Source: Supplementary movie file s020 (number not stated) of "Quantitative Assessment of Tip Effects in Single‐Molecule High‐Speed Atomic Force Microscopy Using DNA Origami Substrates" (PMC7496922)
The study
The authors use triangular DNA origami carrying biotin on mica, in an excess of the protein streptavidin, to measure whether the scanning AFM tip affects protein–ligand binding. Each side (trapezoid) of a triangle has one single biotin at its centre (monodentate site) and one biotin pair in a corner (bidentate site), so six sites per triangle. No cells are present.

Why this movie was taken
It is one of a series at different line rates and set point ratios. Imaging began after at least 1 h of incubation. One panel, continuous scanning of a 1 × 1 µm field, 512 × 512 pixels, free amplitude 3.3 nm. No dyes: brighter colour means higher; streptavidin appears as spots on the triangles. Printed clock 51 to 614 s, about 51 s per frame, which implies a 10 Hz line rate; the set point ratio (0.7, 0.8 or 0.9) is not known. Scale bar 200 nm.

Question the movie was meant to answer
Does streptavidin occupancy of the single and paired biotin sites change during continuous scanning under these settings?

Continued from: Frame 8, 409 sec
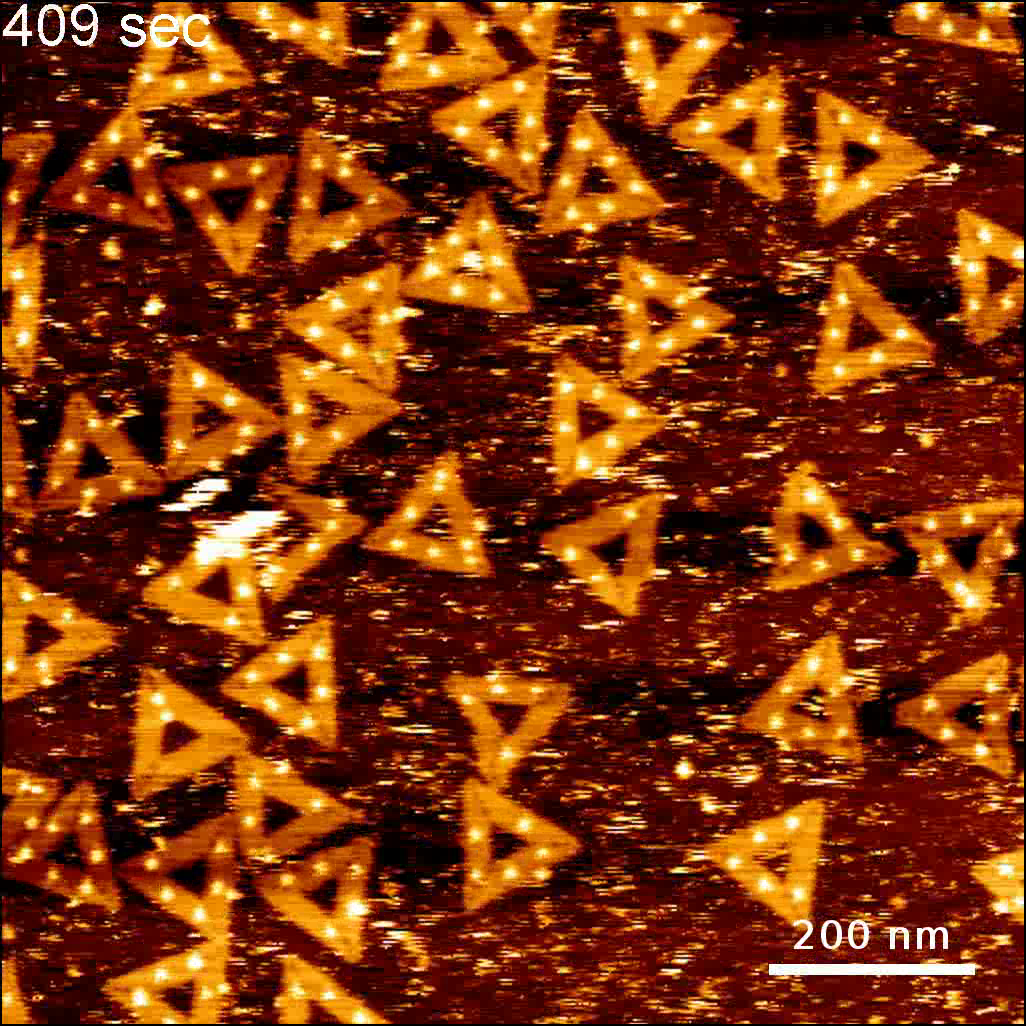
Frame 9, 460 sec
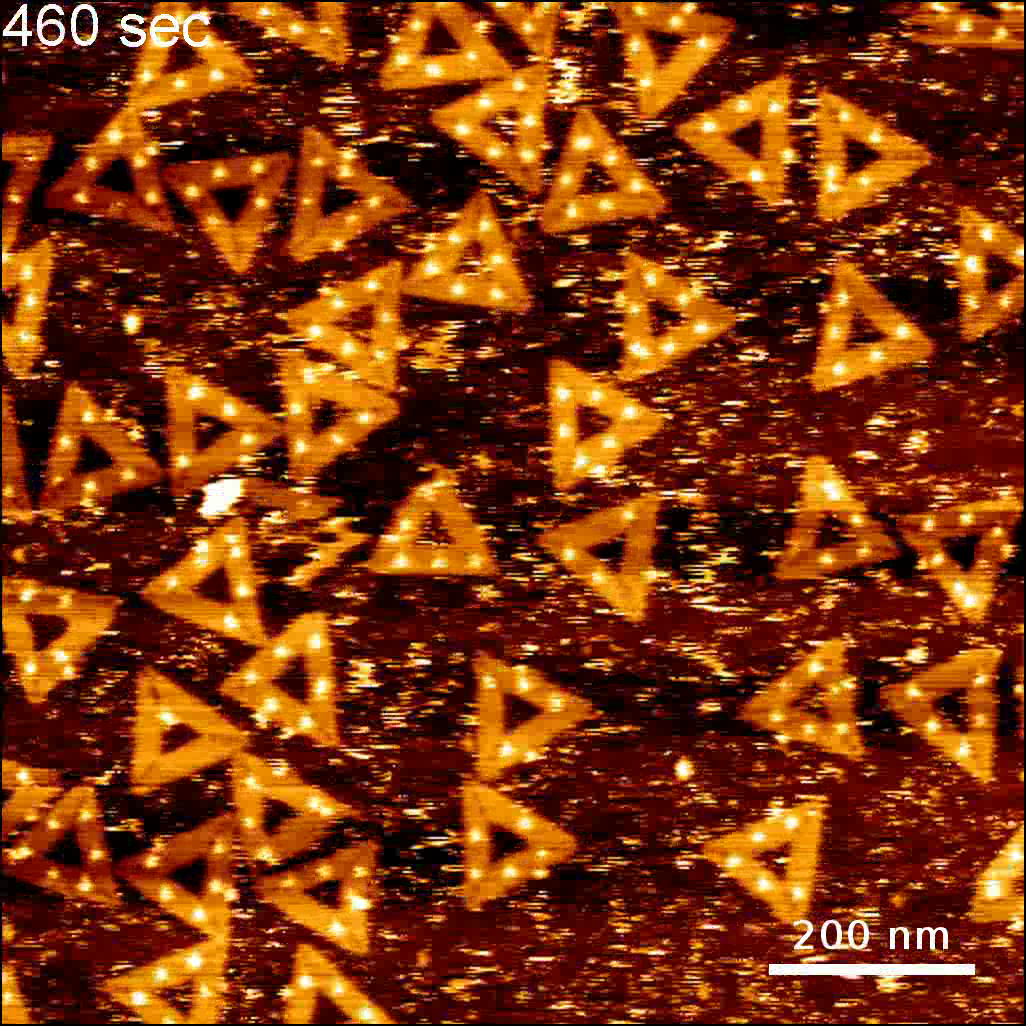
The central raft has lost streptavidin from a paired site. Its spot near the lower right corner, bright in every scan until now, is gone, leaving four. The raft also turned about 11° anticlockwise, so the loss and the movement fall in the same 51 s, and a disturbance by the tip could explain both, though nothing here shows the cause. This scan of the raft is blurred, so confirmation needs a later frame.

Elsewhere sites have refilled or become readable. The spot near the right tip of the former five-spot raft is distinct again, and the paired site that emptied at 358 s on the sparse raft right of centre is occupied again. With free streptavidin present, rebinding is a reasonable reading of the latter, although this spot sits close to the raft's edge.

The tall mass has shrunk to a compact clump about 35 nm across, which supports the reading that much of its earlier length came from one loose object displaced line by line. It has cleared the raft beneath it, which now shows about six spots, so streptavidin stayed bound under that contact. The V-shaped piece has lost most of its hold on the mica: one arm is faint and the other is broken into streaks. The raft below the centre turned about 20° and one at the left edge about 17°, each keeping several spots. Overall occupancy shows no clear decline.

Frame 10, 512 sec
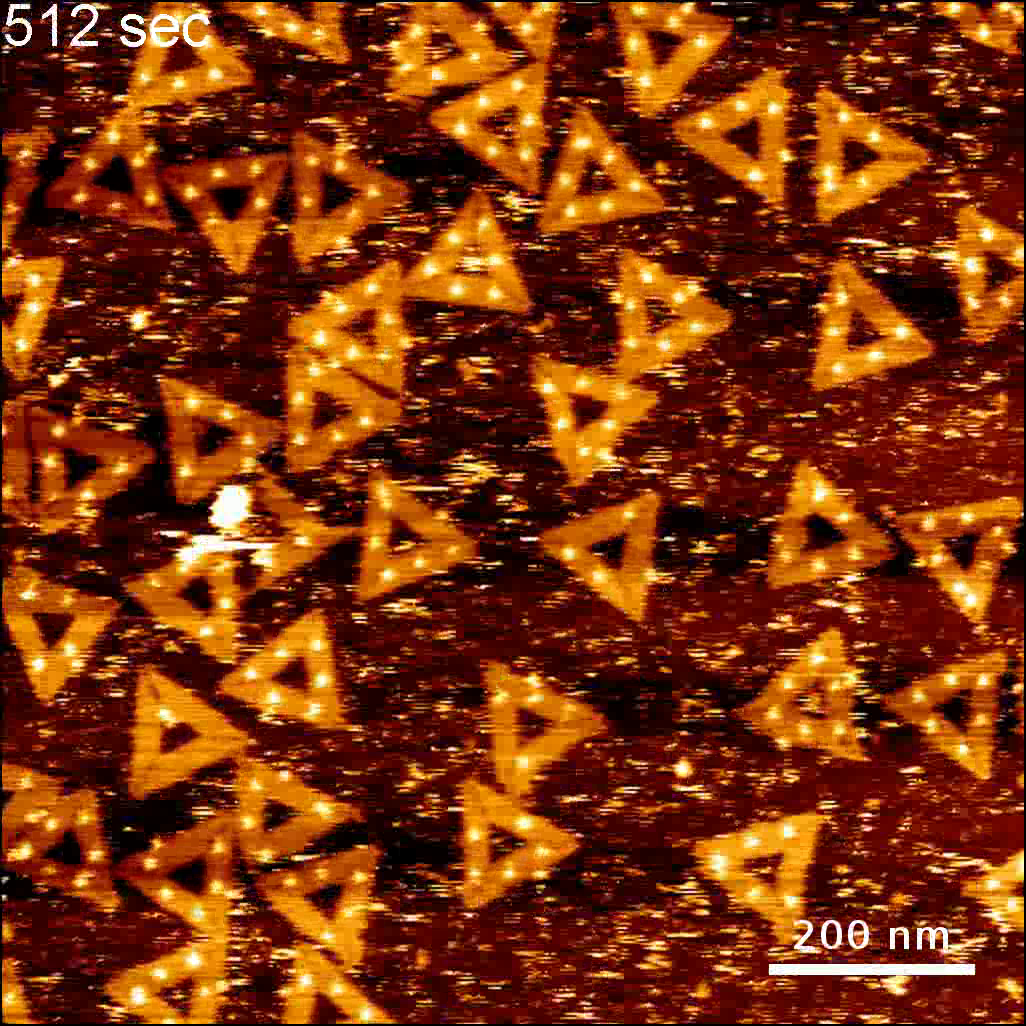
The V-shaped origami piece has regained a hold on the mica. Both arms again scan as firm bands, and its tip reaches the central raft, so the loss of hold I described at 460 s was temporary. Exchangeable cation bridges between DNA and mica would allow such detachment and recovery.

The tall clump has moved only slightly, but a second bright patch now smears along the scan lines over the top of the raft beneath it. A piece may have broken off, or the clump may have been displaced partway through the scan. That raft turned slightly and now shows roughly three clear spots, but its upper corner is covered, so this is no evidence of unbinding.

The central raft turned about 24° anticlockwise and slid nearly 30 nm with four spots; the paired site that emptied at 460 s is still empty in this sharper scan, which makes real unbinding likely. The opposite has happened at the right edge, where the single site empty since 256 s carries a bright spot again. Free streptavidin has probably rebound there, which shows that an emptied biotin can stay usable. The raft up and to the right of the central one turned about 13° with all six proteins. Losses and gains remain few, so occupancy shows no clear net change at either site type.

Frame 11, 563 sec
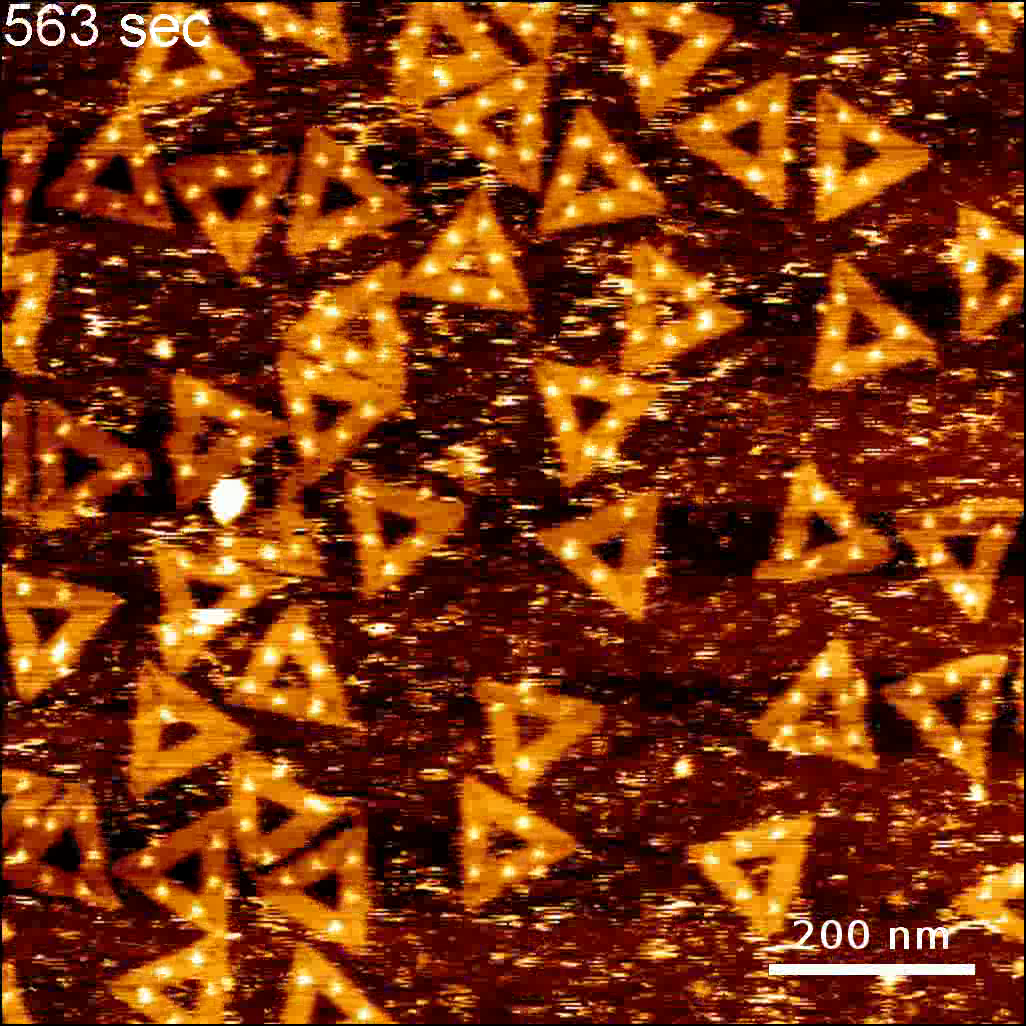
The DNA rafts keep re-seating on the mica, and the strongest test of the protein bond comes from the raft beneath the clump. Its triangle has turned by roughly 45° clockwise, if it took the shorter route, and about five spots are now distinct where only three were readable. The obstruction was therefore hiding streptavidin, as suspected, although another bright smear may still cover a site.

That smear now lies across the raft's lower side, while the compact clump has barely moved. This favours a separate loose piece over a jump of the clump partway through the scan, though its origin is unknown. The V-shaped piece has swung away from the central raft and looks ragged again, so its renewed hold was weak.

The raft below turned about 15° anticlockwise with all six spots in place. The central raft turned about 20° further anticlockwise, the same way as in the two previous intervals, and keeps four clear spots. Its paired site near the right tip is still empty, as it has been since 460 s, so this is now a sustained loss rather than a single faint reading. The right-edge site that refilled at 512 s stays occupied. Occupancy shows no clear net change.

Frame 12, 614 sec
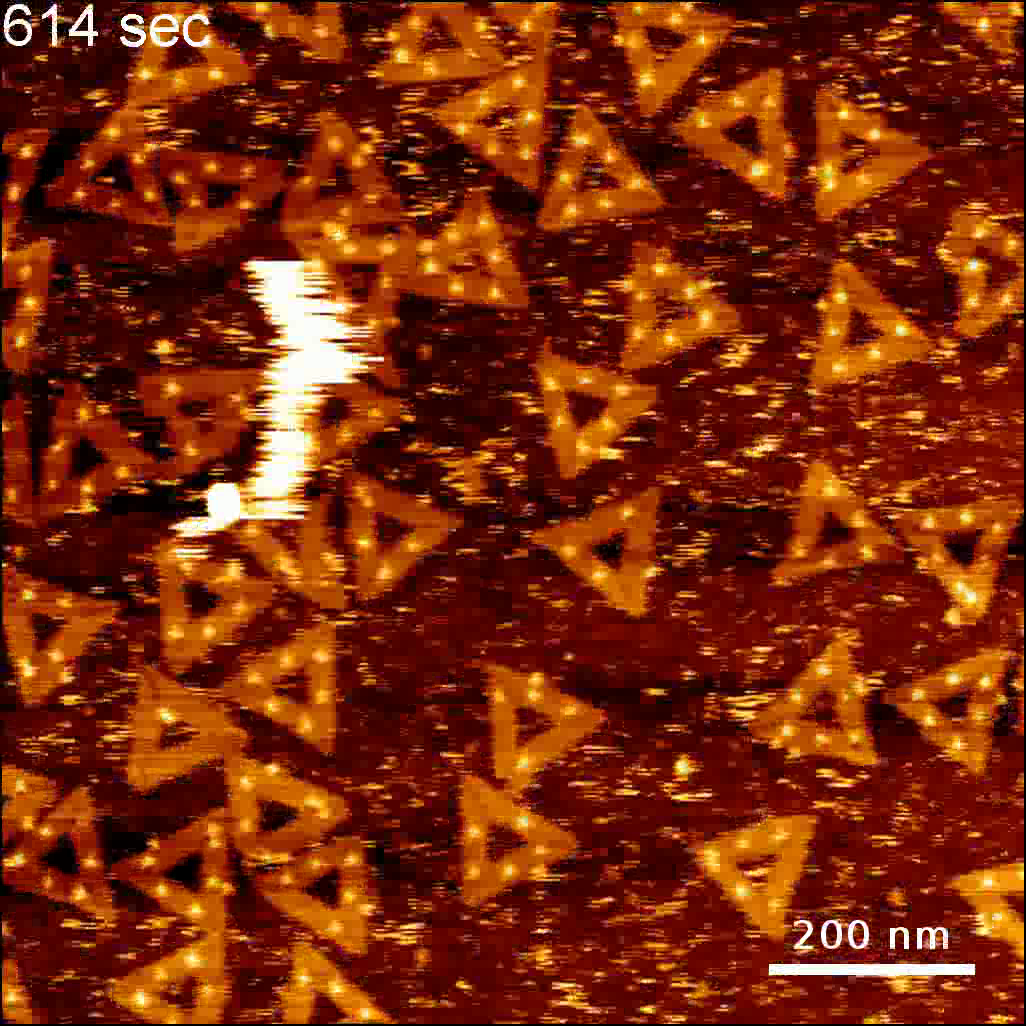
The tall material is now clearly at least two objects. A ragged column about 250 nm long spans some 13 s of scanning, and its lower end shares scan lines with the compact clump, which has barely moved. This supports a second loose object displaced line by line, probably by the tip, though a large flexible aggregate is possible. It hides part of the touching pair, so those sites cannot be counted. The raft below the clump has its lower side clear again, with streptavidin still there.

Rafts near the column have been disturbed. Two in the upper-left row, almost motionless until now, each turned about 14° towards or beside its upper end, and the one left of the column also turned and shows only about three clear spots. One farther below turned about 25° and keeps all six. Whether the column pushed its neighbours, or one tip disturbance moved everything, cannot be told.

Rafts scan dimmer over the whole field, probably because the tall object changed the height scale, but spots keep about three quarters of their contrast and can still be judged away from the column. The central raft's paired site is still empty and the refilled right-edge site is still bright. Across ten minutes, occupancy stays near 80% at single sites and 95% at paired sites, with a few lasting losses. Unbinding followed by rebinding between scans remains possible.

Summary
Each DNA origami triangle is a flat raft held on mica, probably by cation bridges, and presents three single biotins and three biotin pairs. Streptavidin has four biotin pockets, so it can hold a single biotin once or a pair twice. By 51 s, after at least an hour of incubation, about 84% of the readable single sites and 95% of the paired sites were occupied.

Over the next ten minutes, the rafts moved far more than their protein changed. From 102 s onward, many turned or slid between scans while keeping their spots, so the biotin bonds appear to outlast the DNA–mica contacts. One weakly held raft near the centre became streaky at 204 s, partly recovered at 256 s and left its site by 307 s. Tall material appeared at 358 s, shrank to a compact clump by 460 s, and at 614 s was joined by a ragged column about 250 nm long. Tip drag and thermal motion could both contribute to these movements.

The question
Streptavidin occupancy changes very little. Followed site by site on about 35 rafts, single sites stay between 78 and 84% and paired sites between 91 and 96% from 51 to 614 s, with at most a slight downward trend at single sites. Under this near-constant total, a few sites do empty for good: single sites at 153 s (tentative), 204, 307 and 358 s, and paired sites at 204 and 460 s. Others emptied and were occupied again, including a single site from 256 to 460 s and a paired site at 358 and 409 s. Several losses came on rafts that hardly moved.

Another movie of the series, scanned about seven times faster, shows what a strong loss looks like by a similar count: single sites fall from about 70% to 20% by about 150 s, and paired sites from about 85% to 60–65% within about five minutes. Nothing like that happens here. Paired sites are clearly fuller than single ones, but too few losses occurred to rank their stability.

With a bond lifetime near ten days for free biotin and streptavidin (PMC11475364), almost no unforced loss would be expected among these sites in ten minutes. The tip may therefore contribute, but single biotins on other origami are more dynamic (PMC11475364) and the biotinylated strand itself could be lost. Refilling between scans could also go unseen, the set point ratio is unknown and there is no unscanned comparison, so a small tip effect can be neither shown nor excluded.

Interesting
1. Rafts differ in mobility. Several near the upper left scarcely move through 563 s, while others turn repeatedly; two of the still ones turn about 14° at 614 s, when the tall column appears beside them. Crowding or uneven cation bridging could explain the difference, and low magnesium is known to leave origami mobile and easily manipulated on mica (PMC8399889). I am confident of the difference, but not of its cause. Varying magnesium or nickel, raft density and line rate, and comparing with a field left unscanned between two images, would separate anchorage from tip drag.

2. Some emptied sites stay empty for minutes in excess streptavidin, while others refill. A site that refills must have kept its biotin; one that does not may have lost its biotinylated staple, or be blocked. The same could explain sites empty from the start, as on the raft right of centre, which holds three or four proteins. I am confident of the pattern, but the cause is a guess. Adding fresh streptavidin, or marking the staples independently, would test it.

3. Tall material appears near displaced rafts. Streptavidin has spare pockets and could link biotinylated origami into aggregates, but collapsed DNA or contamination is equally possible. My confidence in linking is low. Repeating with biotin-free origami, or with a monovalent streptavidin, would test it.

